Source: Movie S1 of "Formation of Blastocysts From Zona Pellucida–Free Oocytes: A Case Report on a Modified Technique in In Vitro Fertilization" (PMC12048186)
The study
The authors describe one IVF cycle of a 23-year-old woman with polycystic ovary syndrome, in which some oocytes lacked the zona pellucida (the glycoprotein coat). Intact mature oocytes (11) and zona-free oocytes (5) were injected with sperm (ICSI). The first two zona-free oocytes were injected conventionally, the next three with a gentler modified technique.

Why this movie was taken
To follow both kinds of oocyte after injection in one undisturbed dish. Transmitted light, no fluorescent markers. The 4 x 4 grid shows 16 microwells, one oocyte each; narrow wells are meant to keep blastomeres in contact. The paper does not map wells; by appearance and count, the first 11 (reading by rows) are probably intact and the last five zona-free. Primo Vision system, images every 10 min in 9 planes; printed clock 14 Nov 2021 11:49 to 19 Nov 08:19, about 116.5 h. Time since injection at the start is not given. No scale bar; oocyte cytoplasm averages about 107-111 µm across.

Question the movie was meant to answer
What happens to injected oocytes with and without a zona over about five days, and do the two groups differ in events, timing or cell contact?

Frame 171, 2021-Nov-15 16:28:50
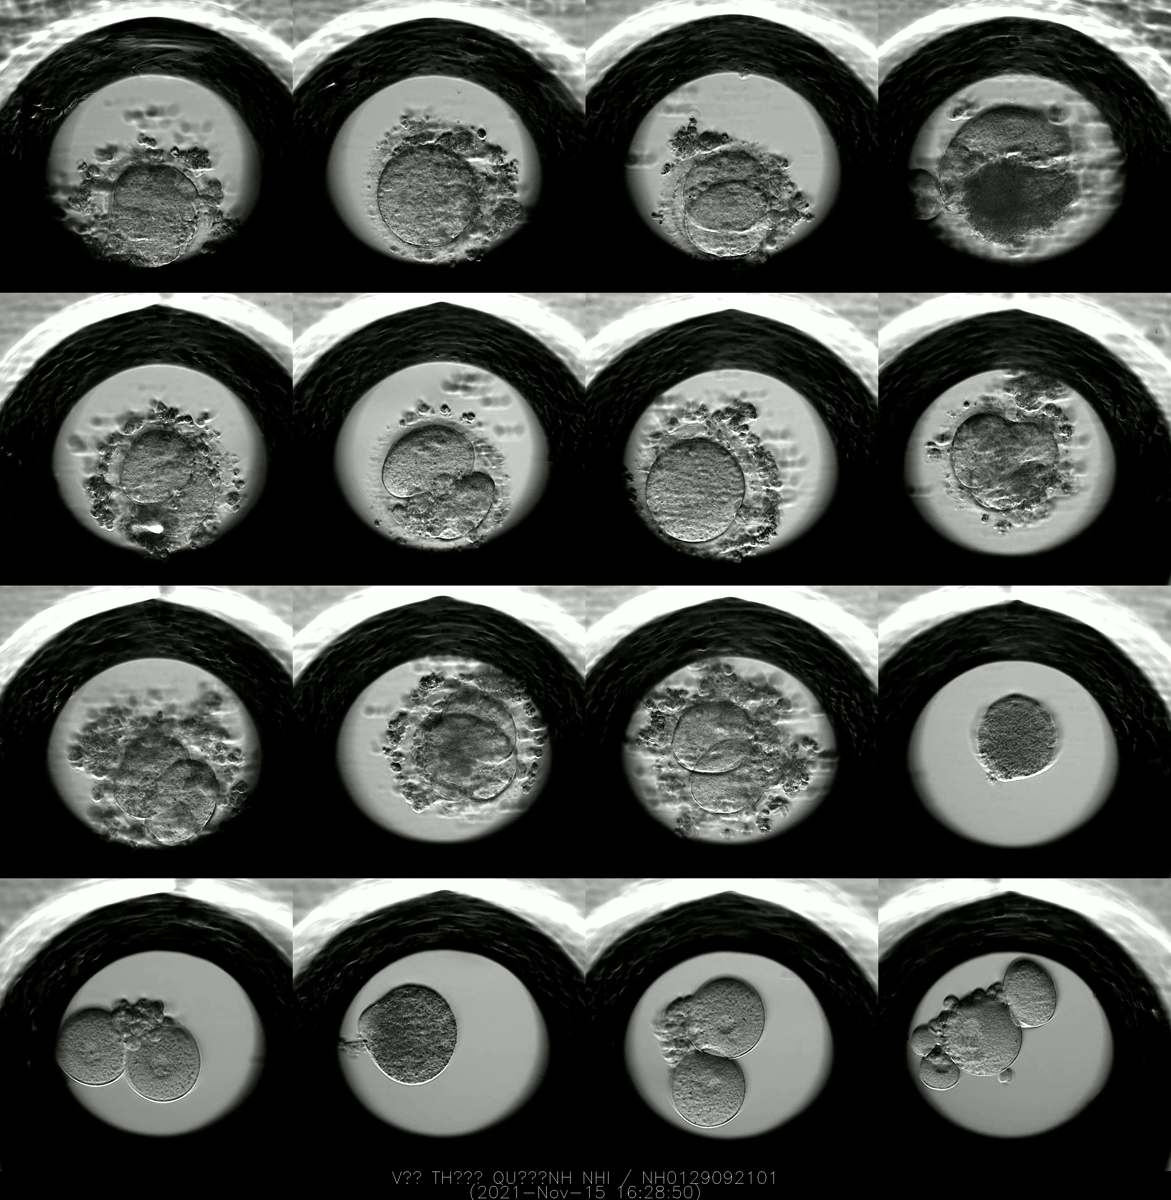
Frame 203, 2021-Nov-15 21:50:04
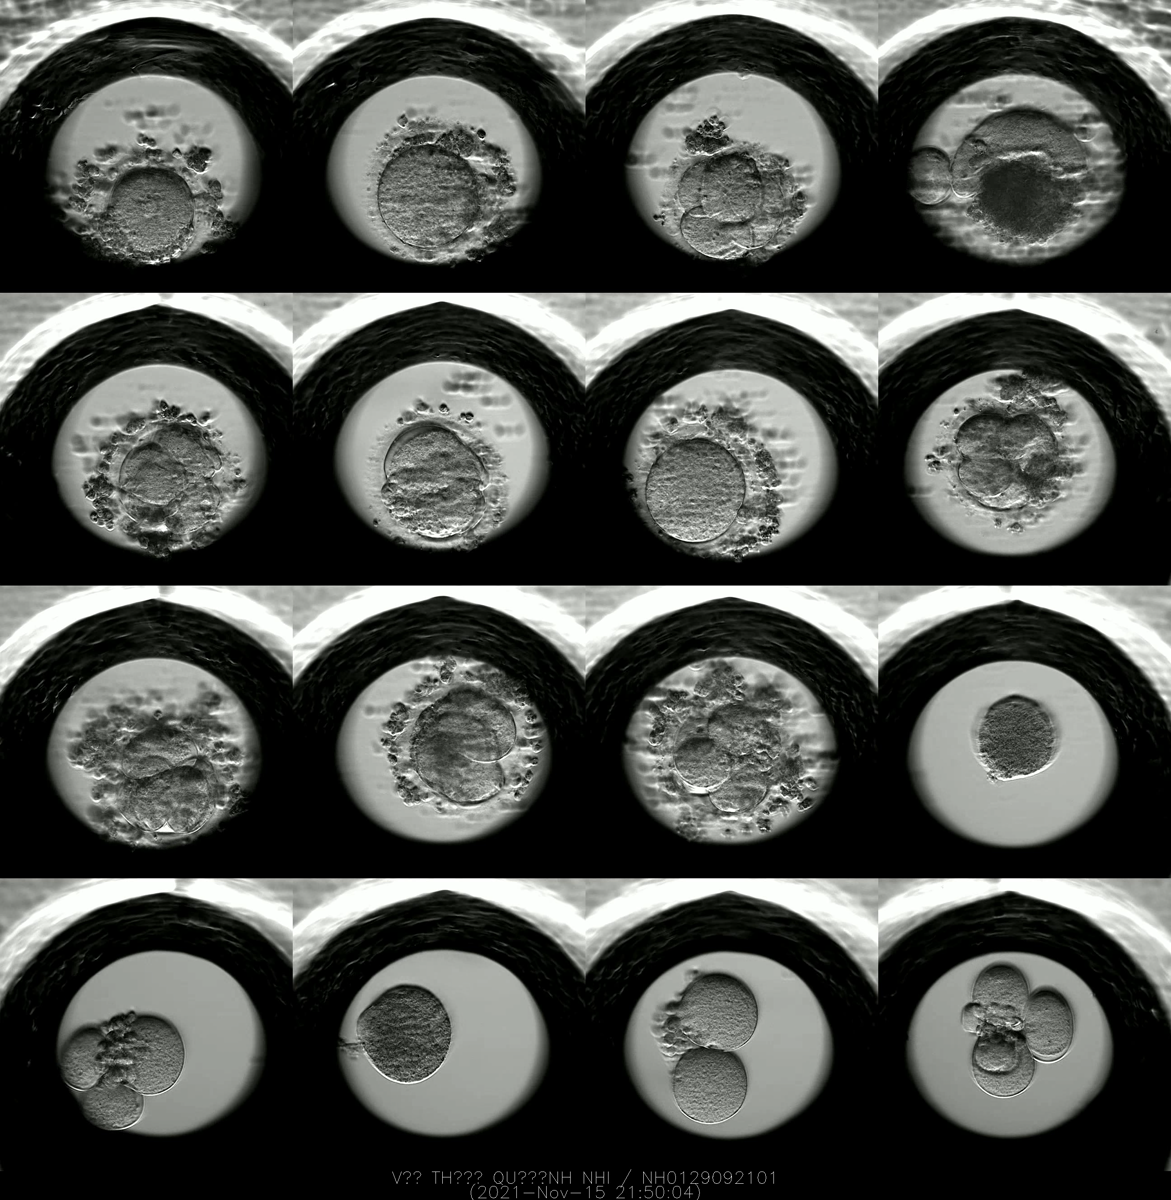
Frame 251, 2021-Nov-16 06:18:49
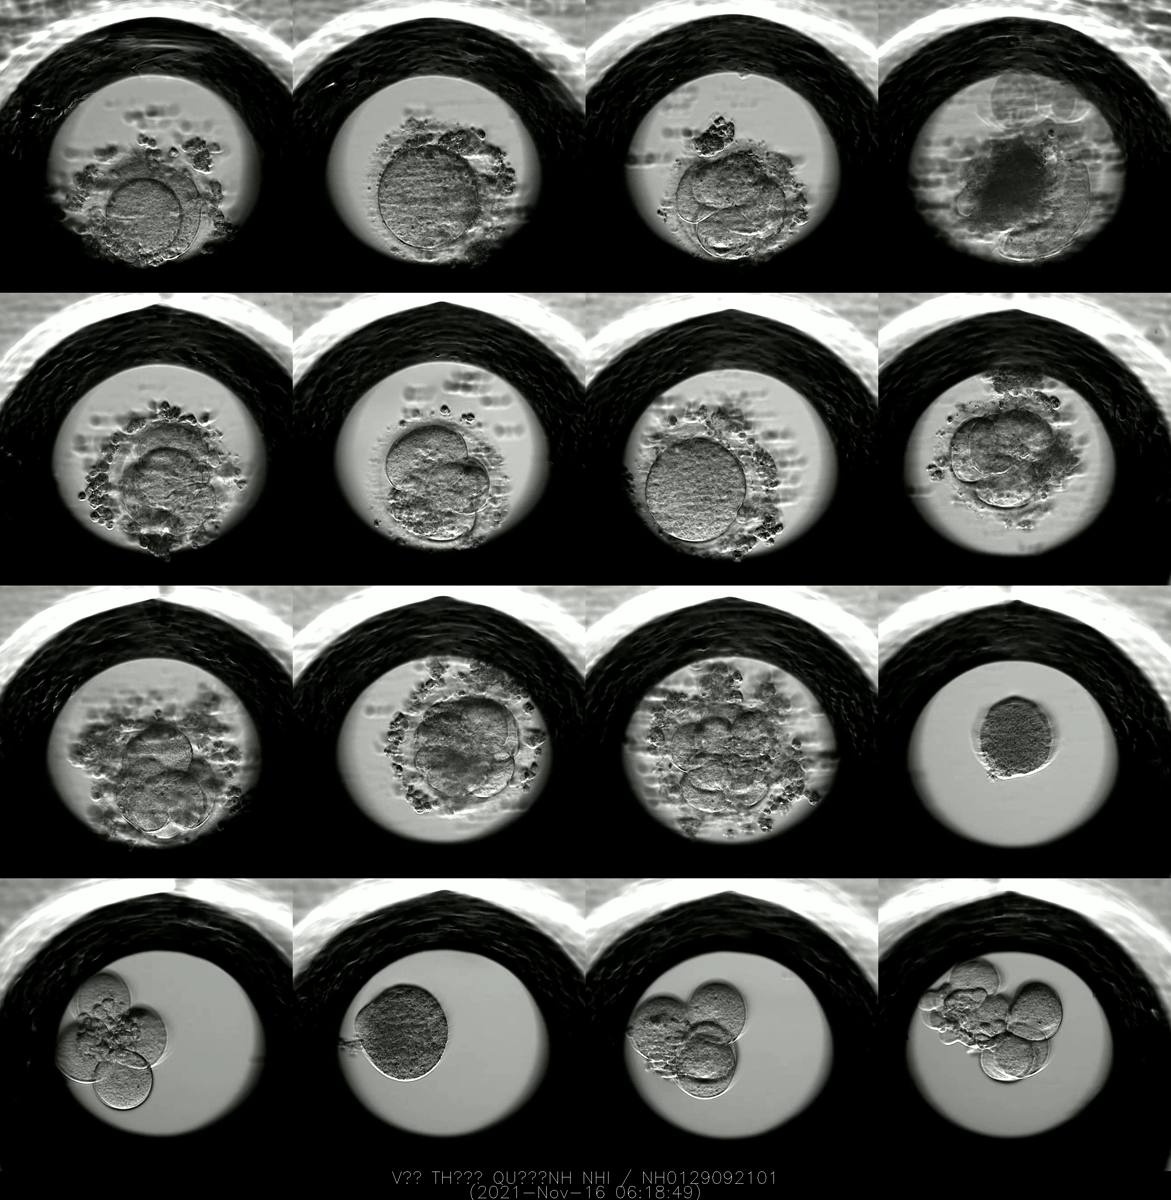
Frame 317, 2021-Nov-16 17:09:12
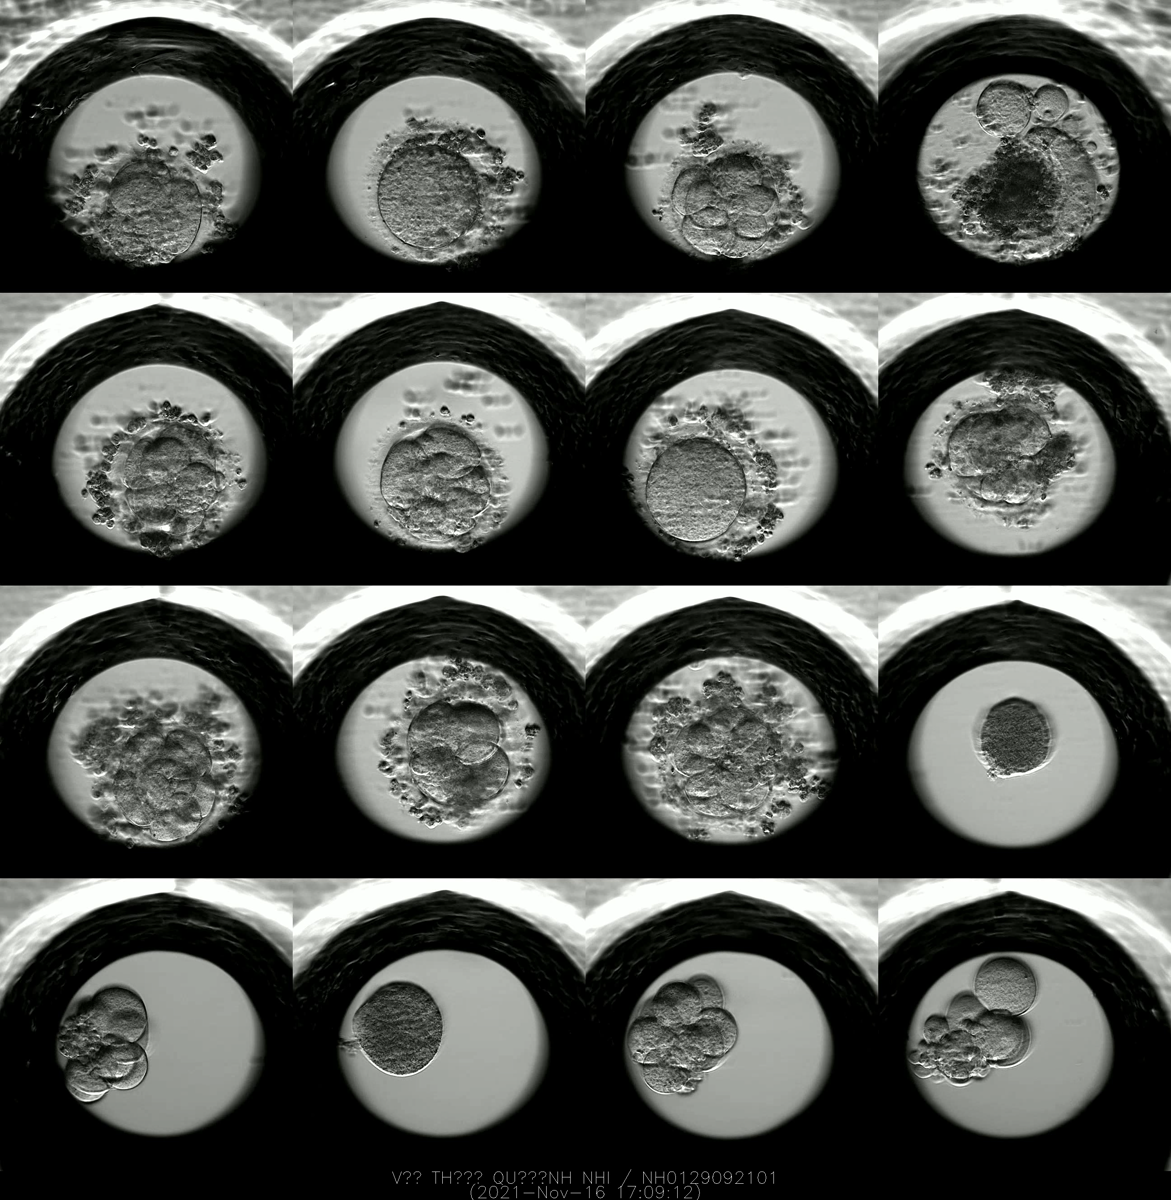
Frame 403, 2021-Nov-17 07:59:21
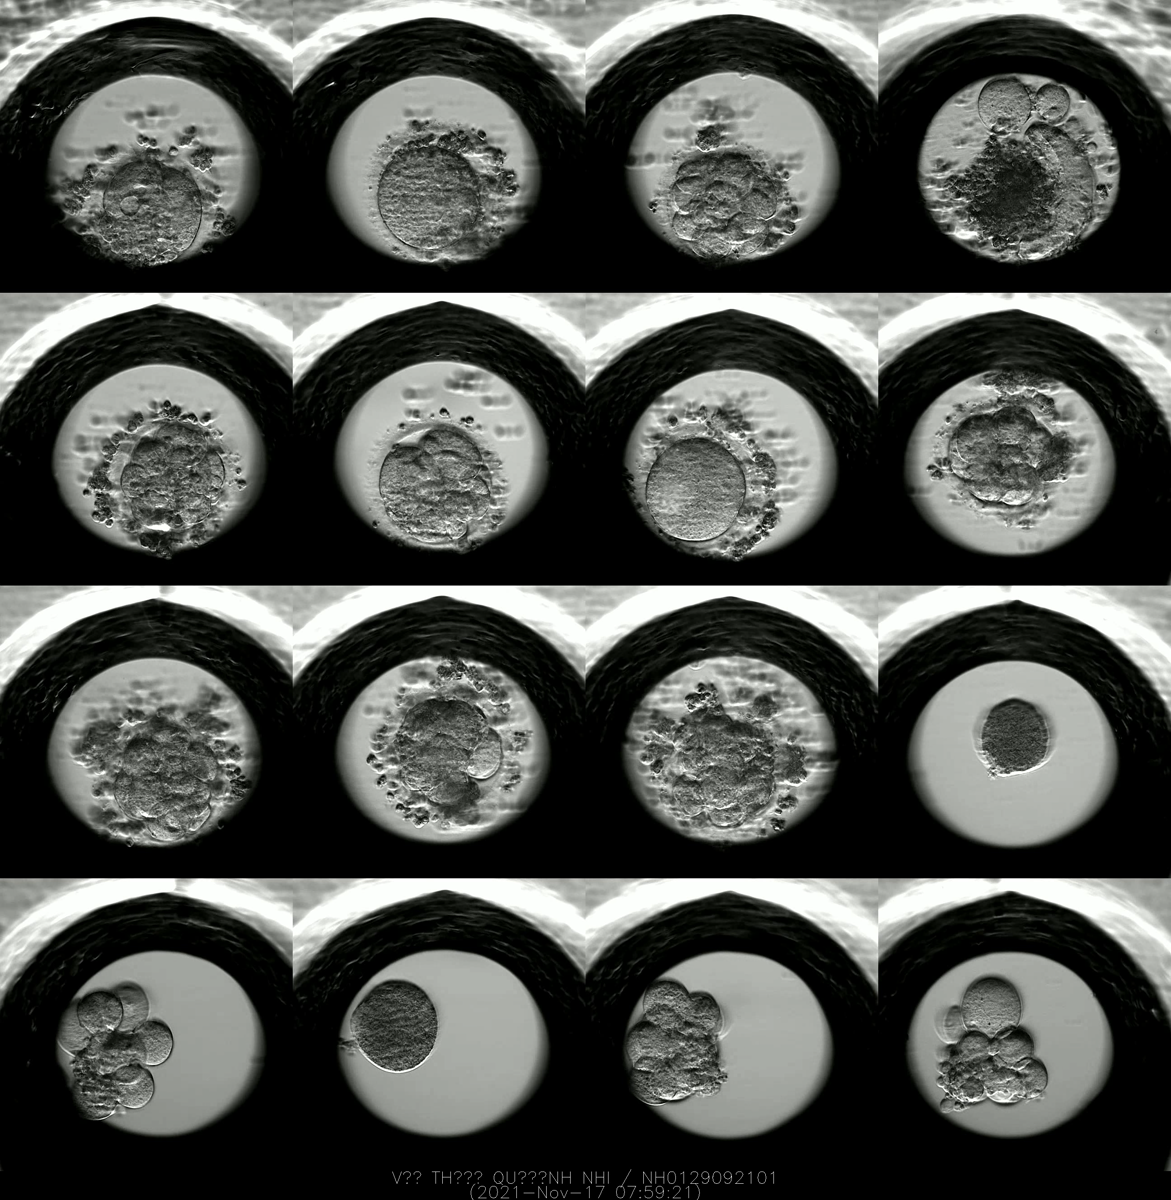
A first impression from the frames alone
The excluded giant blastomere may be the smaller two-cell daughter, never successfully divided since day 1. Seen: first cleavage is unequal. The smaller daughter stays whole while the larger divides, then swings to a peripheral position with narrow contact (frames 157-177). Much later one large cell deforms into lobes, returns to a sphere (about frames 287-307) and stays smooth, single and outside the blastocyst. By eye its diameter (about 0.6 of an oocyte) resembles that of the smaller daughter. Inference: if they are the same cell, the defect began at first cleavage, the cell missed several cycles before its failed attempt, and exclusion may discard a missegregated half-lineage while the sister lineage alone forms a blastocyst. An ordinary four-cell-stage blastomere would be about the same size, and rearrangement after frame 177 breaks the identity.

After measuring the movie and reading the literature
Giant cell outside blastocyst dates from first cleavage
In one coat-free human embryo (1 of the 3 that cleaved), the smaller of the first two cells can be followed to the end: no completed equal division was seen, it made lobes about 27 hours after its birth and drew them back in, and it stayed outside the blastocyst.

The question was whether the large smooth cell outside the fifth zona-free blastocyst is the smaller product of first cleavage or a blastomere arrested later. What cannot be tested here is why it failed: there is no DNA signal, no genetics and only one focal plane.

What is seen concerns one cell in one embryo, 1 of 3 zona-free embryos that cleaved. The zygote in well 16 splits unequally at frame 123, shedding many fragments. The larger daughter divides between 181 and 183, about ten hours later; the first reader put this too early. The smaller daughter stays in place, unchanged, across that step. Both products of the larger daughter divide between 245 and 251 while the right-hand cell is still whole. That cell rounds up, deforms from 283-285, forms at least three lobes and is one sphere again by 307, starting about 27 h after its birth and out of step with its sister's line. It stays single and outside to the end, beside an expanded blastocyst.

Against this, fragments overlap the cell at 207-251, a small lobe may have been shed or resorbed, and one size fit there is low (53 px). Size itself proves nothing: the sphere, about 0.63 of the zygote's diameter, matches a true four-cell-stage neighbour. Identity rests on tracking, and I put it at about 88%. The cell missed two rounds, not 'several'.

The cause is inference. By eye no nucleus appears in 12 zoomed frames of the cell, whereas its sister has one, as do 4 of 4 two-cell daughters in wells 13 and 15. But my nucleus score put the small cell in the range of nucleated controls. Edge leakage may explain that, yet it does not support an anucleate cell. A first-mitosis error remains the leading reading at about 55%; reciprocal chromosome gains and losses are untested.

Figure 2 of the paper shows the giant cell without comment; Figure 1 does not bear on it. The text says zona-free embryos had no reverse cleavage, multinucleation or direct cleavage. The regressed lobing conflicts with this if failed cytokinesis counts, as it does in PMC9356443.

The class is known. A review describes early non-dividing blastomeres excluded from primate blastocysts (PMC10875028), and cells excluded from human blastocysts carry genome losses (PMC5575028). What is left as new is a single pedigree: the cell left outside this human blastocyst can be followed back to the first cleavage. The original nine planes or sequencing of such a cell would settle the cause.

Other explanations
Identity rivals.
1. An ordinary 4-cell blastomere from the larger daughter: about 7%. For: same diameter (65.6 px at 195). Against: both larger-daughter products are seen dividing at 245-251 with the right-hand cell separate and whole.
2. The cell divided unseen and re-merged, or shed a cell-like lobe, before 283: about 5%. For: protrusion and overlapping body at 211-247, low fit at 223. Against: no equal-sized daughter is seen.
Cause rivals.
3. Anucleate cytoplast with autonomous cortical contraction: about 15-20%, counted inside the 55%. For: no nucleus by eye, off-phase lobing. Against: nucleus score not low; single plane.
4. Intact chromosomes but cytoplasmic damage, fragmentation or unequal inheritance: about 30%. For: heavy fragmentation at first cleavage. Nothing tested separates it from the main reading.
5. Missing zona and narrow contact as main cause: about 10%. Against: wells 13 and 15 also lack a zona and both 2-cell daughters divided (2 of 2); does not explain failure to divide by 181.
6. Display, focus or splice artefact: under 2%; clock and the lineage sequence are continuous.

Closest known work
Nearest opened: PMC10875028 (review, passages opened). Non-dividing blastomeres from early cleavage can be excluded as the primate blastocyst forms; citing Daughtry 2019, such cells were chromosomally chaotic with abnormal nuclei. Same: early non-dividing cell, excluded, blastocyst still forms. Differs: excluded to the blastocoel there, outside the embryo here; human, zona-free, no genetics here.
PMC5575028 (passages opened): cells excluded from human blastocysts; 9 of 11 had detectable DNA (2 of 11 did not); genome loss, and in two embryos the excluded cells' chromosomes nearly complete the trophectoderm set. Covers the complementary-loss idea.
PMC9356443 (passages opened): reverse cleavage including failed cytokinesis; blastocysts still form.
PMC5982554 (passages opened): blastomeres with no apparent nucleus lower the odds of blastocyst formation.
PMC5081708 (passage opened): complete absence of cytokinesis in some cases, set aside from analysis.
PMC6396419 (Daughtry 2019): could not be opened.
PMC9528162, PMC11199590: search abstracts only.
Left as new: only the pedigree of one cell, traced from first cleavage to exclusion in a zona-free human embryo, and its conflict with the paper's 'no reverse cleavage'.

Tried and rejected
Diameter match as proof of identity: rejected (4-cell neighbour 65.6 px). Nucleus score: first version scored the small cell higher than nucleated controls and also failed a negative control, the larger cell before mitosis (16.8); with a smaller mask the controls in wells 13 and 15 separate, but the small cell still scores like a nucleated one. So absence of a nucleus rests on eye only. First fitting run gave no output, rerun as a check. 'Rearrangement after 177 breaks the identity': rejected by tracking. Division of the larger cell at 157-177: corrected to 181-183. Could not be run: nine-plane volumes, sequencing, other movies.

